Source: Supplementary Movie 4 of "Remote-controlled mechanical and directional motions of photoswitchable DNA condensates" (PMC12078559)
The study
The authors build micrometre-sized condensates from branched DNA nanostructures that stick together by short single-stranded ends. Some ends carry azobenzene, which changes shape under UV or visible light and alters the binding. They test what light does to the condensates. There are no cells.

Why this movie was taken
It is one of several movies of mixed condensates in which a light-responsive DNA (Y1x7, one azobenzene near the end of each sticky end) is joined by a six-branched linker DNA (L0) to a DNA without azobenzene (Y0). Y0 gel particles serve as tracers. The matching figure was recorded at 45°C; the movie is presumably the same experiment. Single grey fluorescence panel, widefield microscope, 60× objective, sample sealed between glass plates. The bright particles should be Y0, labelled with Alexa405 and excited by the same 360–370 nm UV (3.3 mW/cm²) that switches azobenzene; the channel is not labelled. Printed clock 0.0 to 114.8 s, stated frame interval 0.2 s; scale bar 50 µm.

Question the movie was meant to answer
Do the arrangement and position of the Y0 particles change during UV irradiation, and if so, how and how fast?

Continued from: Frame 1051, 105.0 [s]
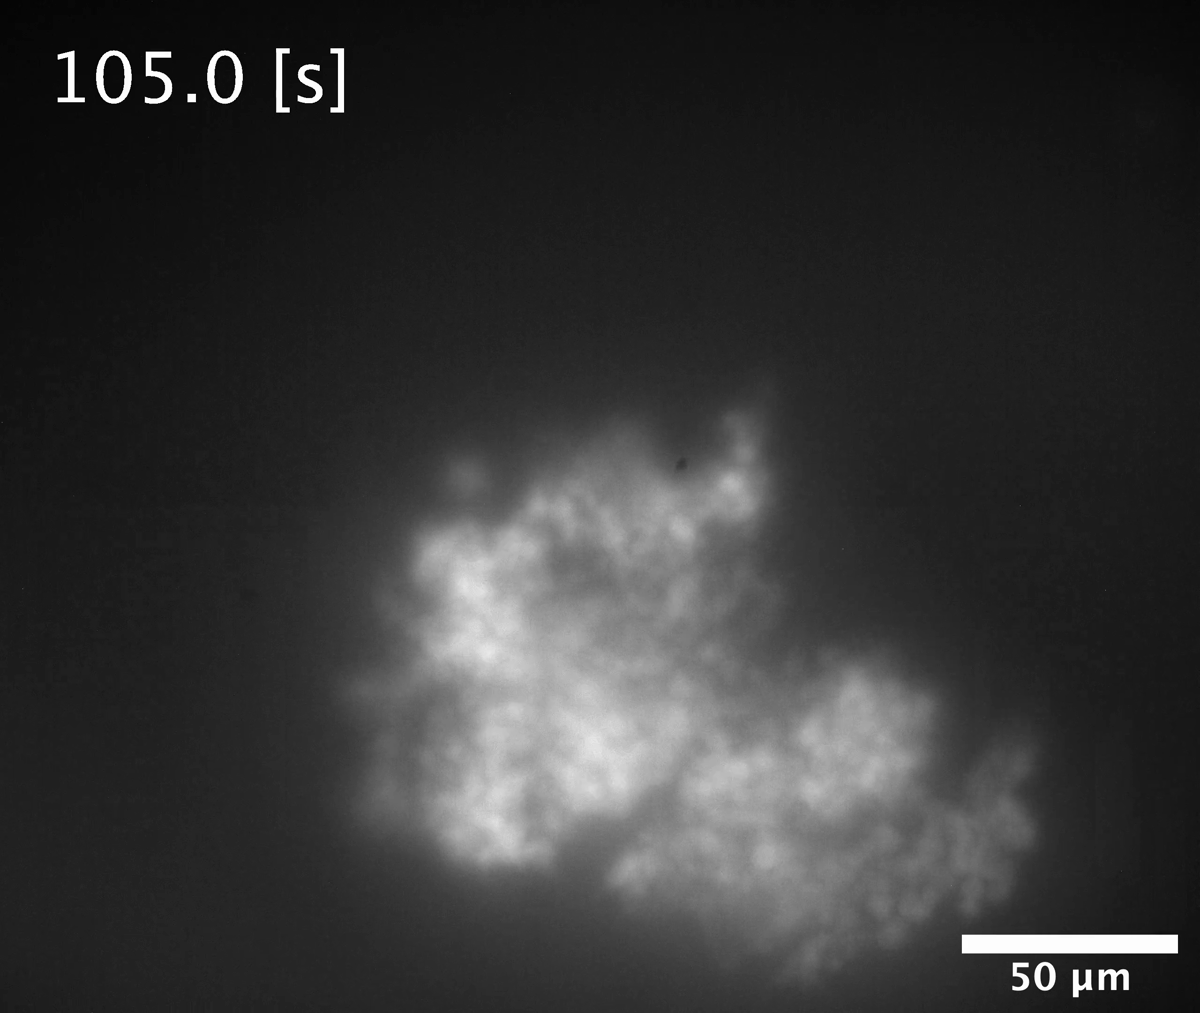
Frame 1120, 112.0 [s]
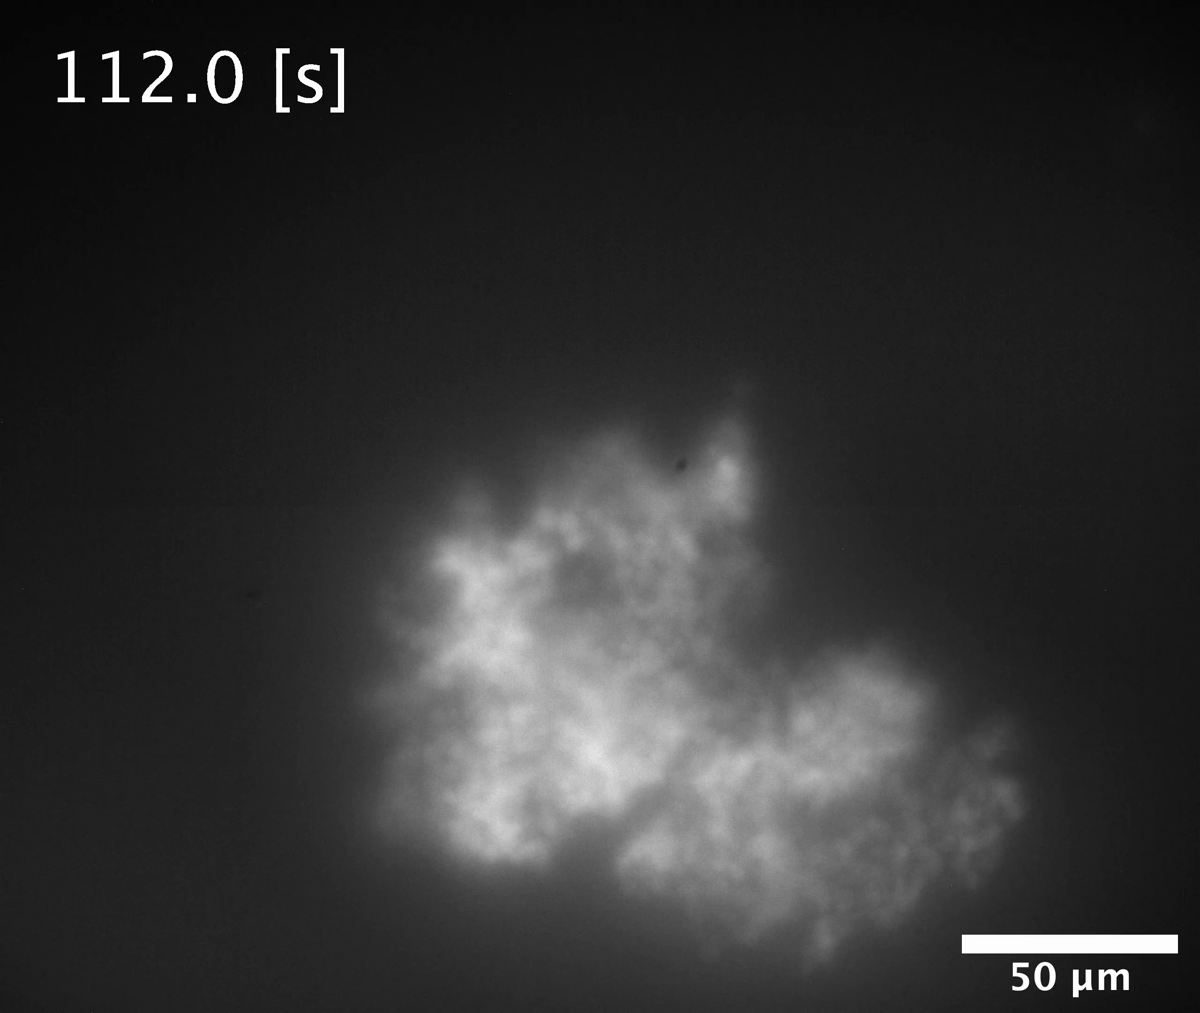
The network is nearly packed down, with remaining motion mostly at its fringes. Dense Y0 probably resists further crowding, while the UV-softened Y1x7 matrix presumably still yields. The faint upper-left Y0 descends about 6 µm and merges into the outline of the left mass, whose outer edge moves in only about 4–5 µm, well below 1 µm/s. The joined top spur stays continuous as it shortens and thickens by a few µm, which supports a real link. The lower clump again hardly moves.

The outer right arm moves about 7 µm inward and upward, near 1 µm/s, while the near corner of the right mass rises about 4 µm and its lower tip rises by a similar amount, sliding about 3 µm away from the left as it does. This reverses the downward swing of its right end noted earlier, so that mass is being drawn upward, perhaps with some rotation, rather than pivoting steadily one way. The seam, notch and central hollow persist, indicating incomplete packing. Y0 grains blur in the core, leaving fusion there unresolved, but remain distinct in the right arm.

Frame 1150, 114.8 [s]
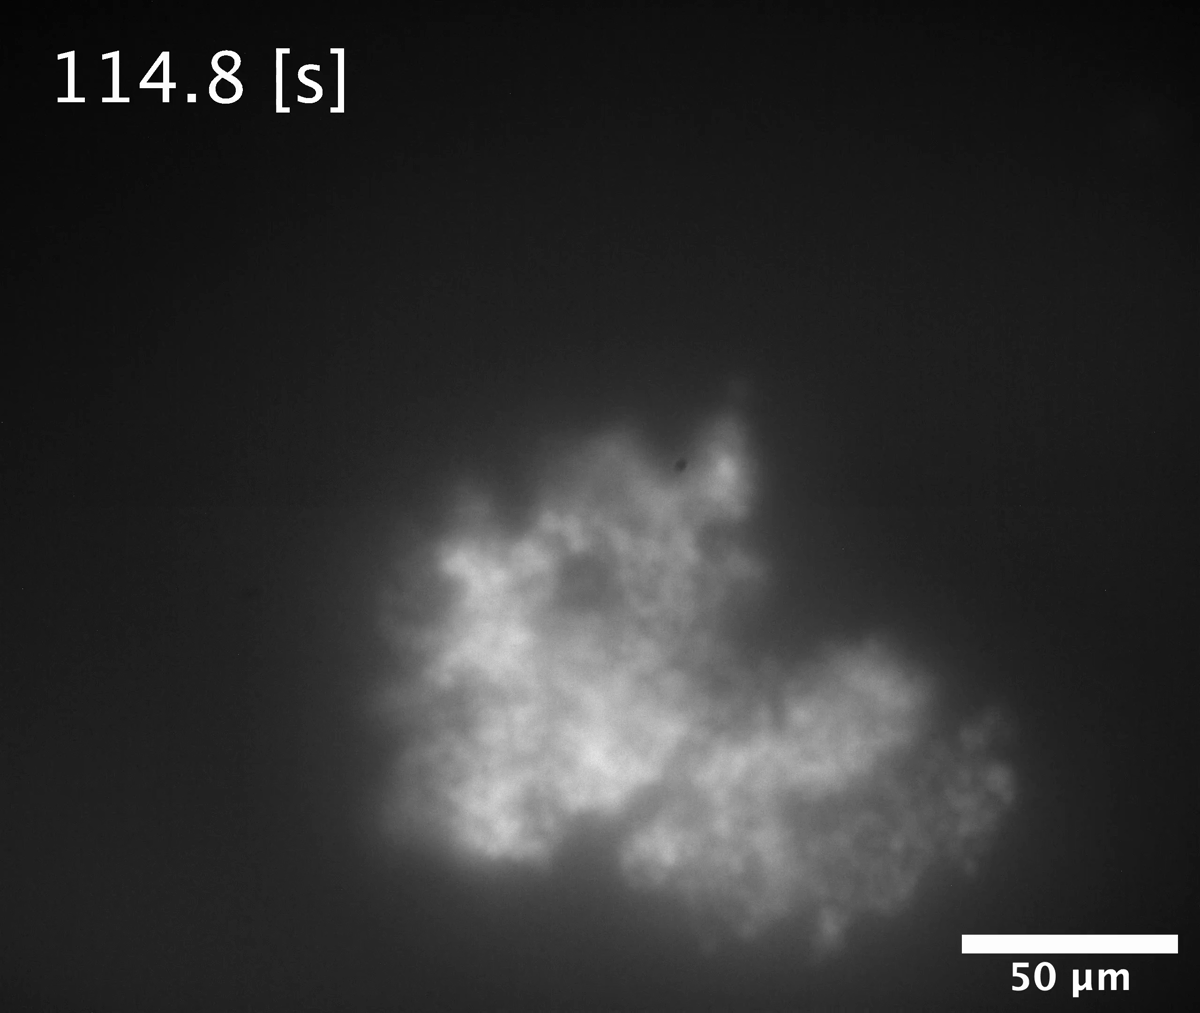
The network ends the recording still tightening, mainly because the right Y0 mass keeps being drawn upward while the denser core is almost at rest. The outer right arm and the lower tip each rise about 3–4 µm, a little over 1 µm/s, and the upper edge of the right mass rises about 2–3 µm. The right mass now moves largely as one piece, suggesting mechanical coupling through the UV-softened Y1x7 matrix. The left mass edges in only 1–2 µm, and the lower clump and top spur hardly move.

The seam, notch and central hollow remain, so packing is incomplete rather than at equilibrium. Over the whole movie, a branching Y0 network has gathered into one irregular aggregate within two minutes, its typical speed falling from about 1.5 to below 0.5 µm/s and its fastest parts from above 3 to about 1 µm/s. Its failure to round up, with grains still visible in the right arm, fits solid Y0 carried by a yielding matrix, which could be a liquid or a very soft gel. That matrix remains unseen, so interfacial tension is still an inference.

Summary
The mixture is a cell-free DNA gel in which Y0 particles should be held by unlabelled Y1x7 through the linker L0. UV probably converts azobenzene in Y1x7 to its cis form, weakening those sticky ends but not Y0's. At 0 s, Y0 particles formed a branching network around gaps up to about 120 µm wide. Y0 stayed still for about 1 s, then the contraction began abruptly, fastest on the left at 3–4 µm/s, with typical Y0 near 1.5 µm/s. Between about 13 and 24 s the typical speed fell by half; arms then shortened into local clumps as links parted and others formed. From about 50 to 66 s the contraction quickened slightly, and the top, right and later left parts converged on a slow lower clump. After about 100 s the typical speed dropped below 0.5 µm/s while loose arms kept retracting. At 114.8 s one irregular, incompletely packed aggregate remained. Solid Y0 carried by a yielding, tension-bearing Y1x7 matrix explains this best, although the matrix was never seen.

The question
Yes: Y0 particles change both position and arrangement during UV. The 0.0 s frame shows an open network, 35.6 and 60.4 s show retracting arms and a shrinking central gap, 85.6 s shows dense masses, and 114.8 s shows one aggregate with a small residual hollow. Motion begins within about a second. Typical Y0 speed is 1.5 µm/s early, 0.7–1 µm/s from about 24 to 100 s and 0.3–0.4 µm/s at the end; the fastest parts run at 3–4 µm/s early and about 1 µm/s last. The area covered by Y0 roughly halves while its peak brightness doubles, as particles stack. The movie answers what happens and how fast clearly, but the cause only partly. It has no dark or Y0-only control and no Y1x7 label, and blur leaves Y0 fusion in the core unresolved.

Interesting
1. UV does not by itself dictate contraction. In the study's companion "spread" movie, a UV-lit clump starts moving within about 0.4 s but its particles disperse outward. In soft gels, surface stress outweighs elasticity below a length that grows as the gel softens [PMC5601460], so UV may soften Y1x7 enough for surface stress to reel in Y0 without full melting. This is a guess; measuring matrix stiffness or fluorescence recovery in labelled Y1x7 under UV would separate soft gel from liquid.

2. The lower clump hardly moves from about 54 s while the rest converges on it. It did move, by several µm, in the first 13 s, so it was not fixed to the glass from the start; it may simply lie near the centre of convergence, offer more drag, or have stuck later. I am confident of the asymmetry, but not of its cause. Passivated glass, repeated fields and depth imaging would separate these.

3. Separated Y0 pieces move in concert: the two top tips stay about 14–20 µm apart from 60.4 to 85.6 s, then join by 105 s. Unlabelled Y1x7 may link them, though out-of-focus Y0 or shared flow could too. I am moderately confident of a link. Labelling Y1x7 with a second dye, adding inert beads to track flow, and omitting L0 would test it.

